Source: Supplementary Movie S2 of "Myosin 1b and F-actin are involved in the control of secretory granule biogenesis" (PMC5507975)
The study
The authors ask whether myosin 1b (Myo1b), a motor that binds both actin filaments and membranes, and actin itself have a part in making secretory granules at the trans-Golgi network. They use neuroendocrine PC12 cells and a simplified model: COS7 cells (monkey kidney fibroblast-like cells) made to express chromogranin A (CgA), a granule protein that induces granule-like structures in them.

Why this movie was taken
It is the Myo1b-depleted condition, paired with a control-siRNA movie (S1). COS7 cells received Myo1b siRNA, then 24 h later a plasmid encoding CgA-GFP, and were filmed live at 37 °C about 5 h after that. The single grey channel is CgA-GFP, which marks the Golgi area and the CgA carriers (small dots). Spinning-disc confocal, 100x objective, one panel, 512 x 512 pixels; the methods give about 5 frames per second (100-200 ms exposures), while a figure made from these movies uses 150 ms steps. No clock or scale bar is printed.

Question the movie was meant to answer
In a cell treated with Myo1b siRNA, how many CgA-GFP carriers are seen around the Golgi area, and how do they move?

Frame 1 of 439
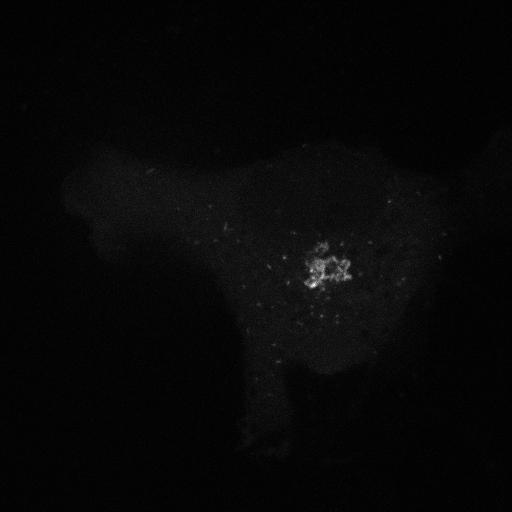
This COS7 cell is pushing newly made chromogranin A through its secretory pathway: about 5 h after transfection, most of the CgA-GFP sits in a compact, looped Golgi ribbon, probably beside the nucleus, which would be the dimmer oval next to it. COS7 cells lack a regulated secretory pathway of their own, but expressed CgA induces granule-like carriers in them. Granins aggregate in acid with high calcium, and condense at the mildly acidic pH of the trans-Golgi lumen, though purified CgA needs a crowding agent to do so (PMC9526250). Carriers must be shaped, cut from the membrane and then hauled away, usually along microtubules by kinesin and dynein. Myo1b can link membrane to actin, and in other work it drives tubule elongation at the trans-Golgi network (cited in PMC7522023), so its depletion tests whether carrier birth, as opposed to later transport, needs this motor.

Export has not been abolished here. About fifty CgA dots lie outside the Golgi, some twenty of them within about one ribbon width of it and the rest out to the cell's edge and extensions, so carriers have already formed and travelled. A few look short and streaked, perhaps because they moved during the exposure, or because they are tubular. The brightest patch, at one edge of the ribbon, may be concentrated cargo or overlapping cisternae. One still frame cannot show budding or speed, and whether this count is low needs the control movie; the knockdown itself is not visible.

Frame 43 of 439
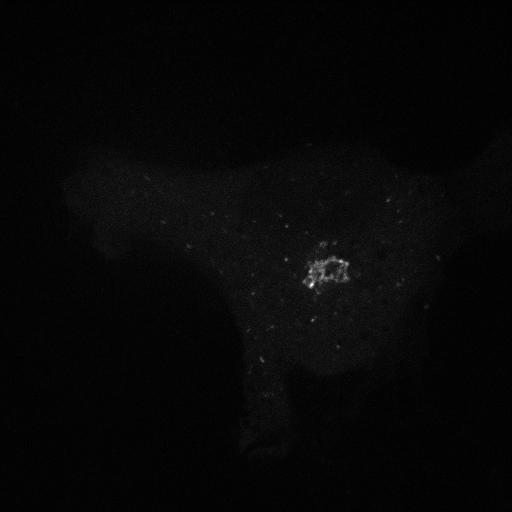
Over these roughly 6 to 8 s, the cell keeps moving CgA carriers that have already left the Golgi, so transport machinery still works in this Myo1b siRNA-treated cell. The carriers behave differently from one another. One beside the ribbon barely shifts throughout, probably tethered or waiting for a motor, and several on the opposite side of the Golgi are just as still. An elongated carrier at the base of the lower extension moves back into the cell body, meets another dot there, then reverses and returns to the base. Another slides from beside the ribbon toward the concave cell margin and stops. Runs, pauses and a reversal are what opposing motors on microtubules would give. Fewer carriers remain just below the Golgi by the end, perhaps because they dispersed or left the focal plane.

The Golgi itself stays in place but is remodelled: its loop looks thinner and more open, the small detached-looking patch above shrinks to fragments, and the brightest cargo contracts to a compact spot. This could be cisternal movement or cargo redistribution, though slight defocus or bleaching may contribute. Faint dots linger below that spot, possibly parts of a tubule or adjacent carriers, but I see no clear scission.

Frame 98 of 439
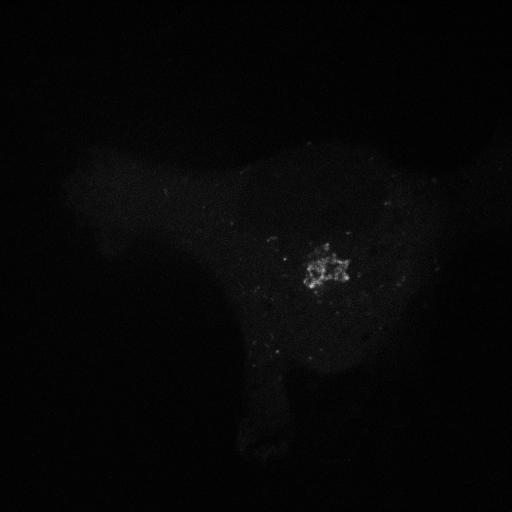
The siRNA-treated cell sends a carrier from below the Golgi out to its edge in these roughly 8 to 11 s. A bright dot that had been waiting there starts to move at the beginning of the interval, passes a second dot, and covers most of a ribbon width in about 2 s before reaching the margin beside the lower extension. Such speed and a nearly straight path fit a motor on a microtubule better than diffusion. At that base several carriers then shuttle back and forth, crossing one another, so arrival there does not mean immediate delivery. The carrier beside the ribbon is at nearly the same place, supporting tethering.

The Golgi keeps reshaping in place. The fragments above the ribbon extend and come to look continuous with it, then persist as a blunt projection. The patch I described earlier as shrinking was therefore probably connected membrane moving through the focal plane, not cargo leaving. The ribbon's large opening narrows while a smaller ring becomes clear on the other side, consistent with mobile cisternae, though focus could contribute. The brightest cargo spot softens with no single bright carrier seen leaving it, which suggests redistribution or defocus, not bulk export. Carriers remain sparse around the Golgi, but without the control this cannot be attributed to Myo1b loss.

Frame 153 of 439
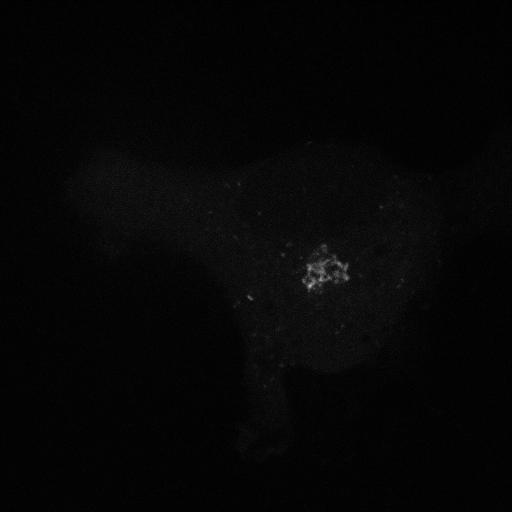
The siRNA-treated cell reverses two carriers in these roughly 8 to 11 s, so its transport runs both ways. A bright carrier enters the lower extension, stops, turns back, and travels up the concave margin until it meets a dimmer dot and the two overlap; a dim one then separates. Others higher on the same margin move toward each other and end as an elongated spot or close pair. Traffic in both directions along one edge suggests a shared route, probably aligned microtubules worked by both kinesin and dynein.

The carrier beside the ribbon stays held through a close encounter. A second carrier comes in from the margin, reaches it, goes on a little nearer the Golgi, turns back and parks just to its nuclear side. The streak seen there is this passing neighbour, so the held carrier itself neither stretched nor followed, which points to its own attachment.

The ribbon's smaller ring widens, then partly fills again, as mobile cisternae would produce, while the blunt projection persists. Faint thin extensions appear transiently below the brightest cargo, possibly tubules, but no scission is resolved. Overall dimming makes bleaching or defocus a plausible reason for fewer visible dots.

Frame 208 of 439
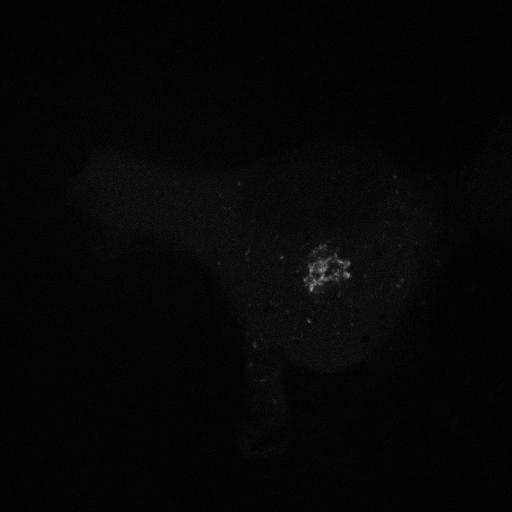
In the siRNA-treated cell, the close pair by the concave margin comes apart and its members take different routes. One, at first elongated along its path, advances toward the base of the lower extension in shrinking steps. The other lingers near the margin for several seconds, then turns inward, blurs as it passes a dimmer dot, and probably is the bright carrier that now speeds away below the ribbon. That carrier is therefore most likely an older one changing course, not a new one from the Golgi, though the overlap with the dim dot leaves its identity probable. Both runs fit motor-driven movement along microtubules, with pauses between, showing that Myo1b siRNA has not stopped long-range travel.

The carrier beside the ribbon stays put as a compact dot. The neighbour parked next to it leaves toward the margin and does not take it along.

In the Golgi, the blunt projection dims and spreads into a loose loop, cargo at the opposite edge becomes a distinct spot, and the brightest patch draws into a downward point. No scission is resolved.

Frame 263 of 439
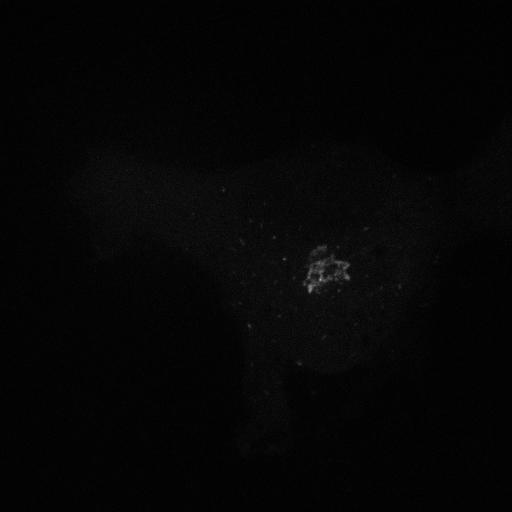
The siRNA-treated cell delivers a carrier to its edge and may release new ones. The bright carrier below the ribbon heads outward with its largest steps first, nearly a ribbon width in under 2 s, slows as it reaches the rounded lower margin, then creeps sideways along it and nearly stops. It was probably driven along a microtubule and then captured or slowed near the cortex. It is still visible at the end, so there is no sign that it has fused and released its cargo.

About midway, two dots emerge at the Golgi's own edge. One lines up outside a nub near the brightest cargo, moves off by about a third of a ribbon width in some 2 s, and waits there. The other appears against the far end of the ribbon, slips past the bright spot there, steps away, and then hovers just below. These are candidate releases, but no neck or scission is resolved, and carriers crossing over the ribbon would look alike.

A spot near the base of the lower extension shifts to the concave margin and lingers, so movement need not be steadily outward. The held carrier beside the ribbon keeps its place while one neighbour steps away and another approaches from the Golgi side. The Golgi's openings sharpen into a mesh, while the loose loop above fills into a cap. Transport after carrier formation still works; the rate of formation remains unresolved.

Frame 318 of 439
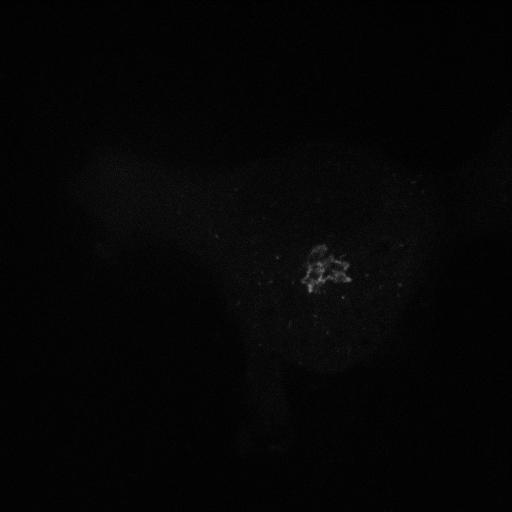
The siRNA-treated cell gives a candidate release from its brightest Golgi cargo. Past the middle of the interval, a small bulge shows beside that tip, a faint dot separates from it within a frame or two, and the dot moves outward into the cytoplasm below the ribbon, then slows. No neck is resolved, so a carrier crossing the tip or entering focus is still possible, but budding at this end is a fair reading.

The carrier held beside the ribbon finally shifts outward late in the interval, by about a seventh of a ribbon width over roughly a second, then settles again at the new site. A brief motor pull or a slipping tether would explain this better than free diffusion. The carrier below the far end of the ribbon hops around one place, so slow or captured carriers are not unique to one spot. The carrier at the rounded margin stays nearly in place and fades, with no flash or spread of cargo to indicate fusion.

In the Golgi, cargo gathers into a blunt knob at the end near that second carrier, while the lower strand thickens and the mesh around it rearranges. The knob remains attached, so it could be a forming exit site or simply a moving cisterna.

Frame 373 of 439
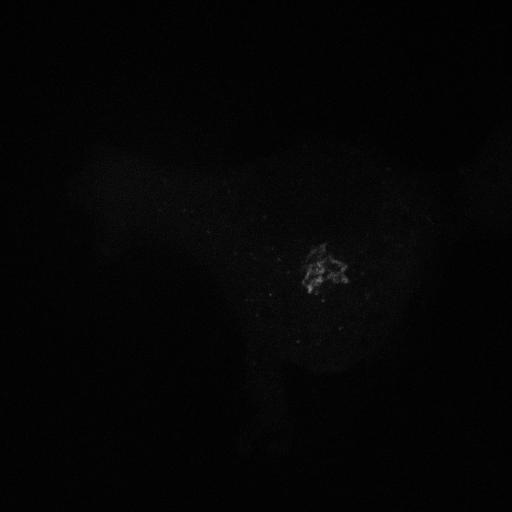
A CgA carrier in the siRNA-treated cell shifts its waiting place along the underside of the Golgi. The carrier that had lingered below the knob slides in steps toward the brightest cargo early in the interval, then holds almost still beneath the lower strand for several seconds and drifts slightly outward. The dot below the lower strand is therefore probably this older carrier, not a newly formed one. Waiting beside the ribbon twice suggests repeated loose capture, perhaps by a Golgi tether or by actin, with short motor-driven moves between. A dimmer dot stays even closer to the brightest cargo throughout and may be part of the Golgi.

The long-held carrier beside the ribbon keeps its new place. It dims, while faint neighbours come and go, but it remains visible at the same site, so it has probably drifted slightly out of focus and not departed.

The knob softens without visibly detaching, which favours a moving cisterna over an exit site. The opening nearest the brightest cargo partly fills and the cap stretches to a point. Carriers remain few and scattered, including along the upper extension, so delivery continues without an obvious burst of export.

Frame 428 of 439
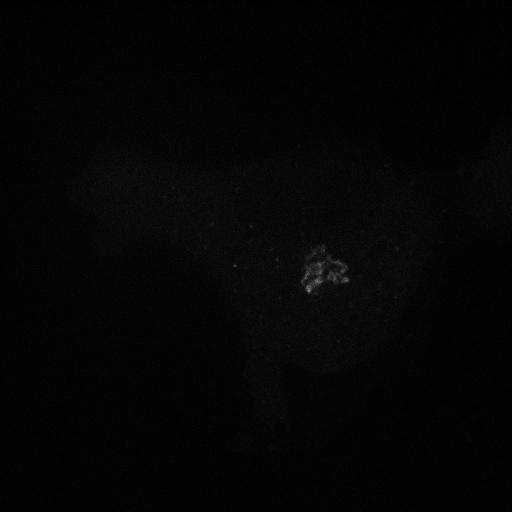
The siRNA-treated cell again sends a carrier a long way, while its Golgi releases none that can be traced. A carrier below and beside the ribbon moves out to the concave margin and then along it toward the upper extension, first in short, uneven steps, then in a longer one, fitting stop-and-go microtubule transport. It is hard to see midway, so its identity is probable, not certain. Another shifts quickly toward the base of the lower extension, then nearly stops and stays there, so a run again ends in a hold at the cell's edge.

The carrier waiting beneath the lower strand holds still briefly, then moves back in and meets the dim dot beside the brightest cargo. A faint dot lies just outside again for a moment and is lost, while the dim one remains. It may have rejoined the Golgi surface or left focus; it does not depart outward. A dot beside the ribbon keeps its place to the end, so the held carrier persists there.

The Golgi's cap loses its point, and the knob sharpens again but stays attached. Few carriers surround the ribbon, though dimming limits the count; transport works, but whether formation is reduced still needs the control.

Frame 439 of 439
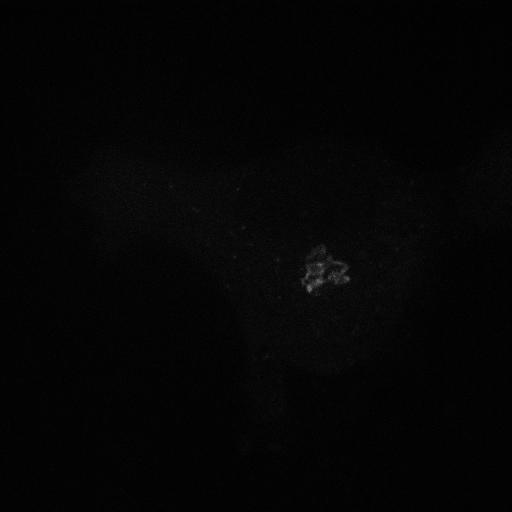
The Myo1b siRNA-treated cell ends the movie still moving its carriers, with no release from the Golgi in these last 2 s or so. A carrier between the ribbon and the upper extension holds still, then shifts smoothly toward the concave margin and nearly stops. Another at that margin backs slightly, then creeps toward the upper extension in small steps while dimming. Such pauses and a small reversal suit motors engaging and disengaging on microtubules. The held carrier beside the ribbon, close to both, does not follow them, so its arrest is probably its own attachment and not a local block. It has now lasted the whole movie, apart from one short step, with the dot visible throughout.

The Golgi barely changes; its knob stays attached. A faint dot below the ribbon has no traceable origin.

Over roughly 65 to 90 s, then, post-Golgi transport persists in both directions, and only a few dots were seen to start from the Golgi's edge, none with a resolved scission. That pattern would fit impaired carrier formation, but low expression, dimming or carriers out of focus could also explain it; the control and carrier counts must decide.

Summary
In this Myo1b siRNA-treated COS7 cell, CgA-GFP fills a looped Golgi ribbon, and scattered carriers lie between it and the cell edge. Carriers must form at the trans-Golgi, detach and travel, usually on microtubules.

The movie lasts about 65 to 90 s. Carriers are already outside the Golgi at the start, so export was not abolished before filming. One carrier beside the ribbon is held for the whole movie, except for one short outward step at about 45 to 60 s. Others travel far: one runs from below the Golgi to the lower margin at about 7 to 11 s, another leaves a close pair for the base of the lower extension at about 25 to 40 s, a third reaches the rounded margin by about 33 to 45 s and lingers, and a fourth probably follows the concave margin between about 55 and 85 s. Several reverse. These stop-and-go, two-way runs suggest opposing motors acting intermittently.

The ribbon stays in place while its openings, cap and knob change shape. A few dots start at its edge (about frames 230 to 241 and 292 to 299) and are candidate releases. No neck, scission or fusion is resolved, and the signal falls by more than half.

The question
The movie answers the movement part well and the number part by comparison only. About 55 dots are detected outside the Golgi at the start and about 30 at the end; within about one ribbon width the count falls from about 22 to about 9. Part of that decline is bleaching: with a threshold scaled to Golgi brightness, the whole-cell count falls only from about 27 to 19.

The control-siRNA movie (S1) shows at least two cells with many more CgA dots. Counted in the same way, at matched brightness relative to the Golgi, it has roughly twice as many dots per Golgi as this cell, both near the ribbon and overall. Control carriers also make long runs. This fits fewer carriers after Myo1b depletion with transport preserved, but it compares very few cells, whose expression, exposure and Golgi size may differ; counts from many cells are needed.

Movement is mixed: held beside the ribbon (frames 1 to 439), nearly still on the opposite side of the Golgi, directed runs with pauses (frames 44 to 57, 164 to 170, 205 to 223, 374 to 428), and reversals (frames 1 to 43 and 100 to 138). The fast runs cover nearly a ribbon width in about 2 s.

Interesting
One carrier stays beside the ribbon while neighbours reach it, turn back and leave. It could be held by actin, a Golgi tether or a stalled motor. I am sure of the arrest and of its identity, not of the cause. Tracking with labelled microtubules and actin, then acute depolymerisation of each, would test this.

A second carrier appears at the far end of the ribbon at about frame 230, hovers below it, slides along the underside at about frames 320 to 332, waits again and then moves back to the brightest cargo. Perhaps carriers without enough Myo1b or actin form but fail to get away, or loose capture at the Golgi is simply normal. I am fairly sure of the path. Comparing how long carriers dwell beside the Golgi in control, depleted and rescued cells would tell.

Carriers repeatedly use the concave margin, between the two extensions, in both directions. Aligned microtubules there could form a shared route. I am fairly sure of the route, but not of its basis; imaging tubulin with CgA would test it.

The ribbon opens and closes its loops within seconds, and a knob forms, softens and sharpens without detaching. This could be ordinary cisternal movement or attempted budding that fails. I am confident of the shape change, though focus contributes. Fast z-stacks with a trans-Golgi membrane marker, in control and Myo1b-rescued cells, would distinguish them.

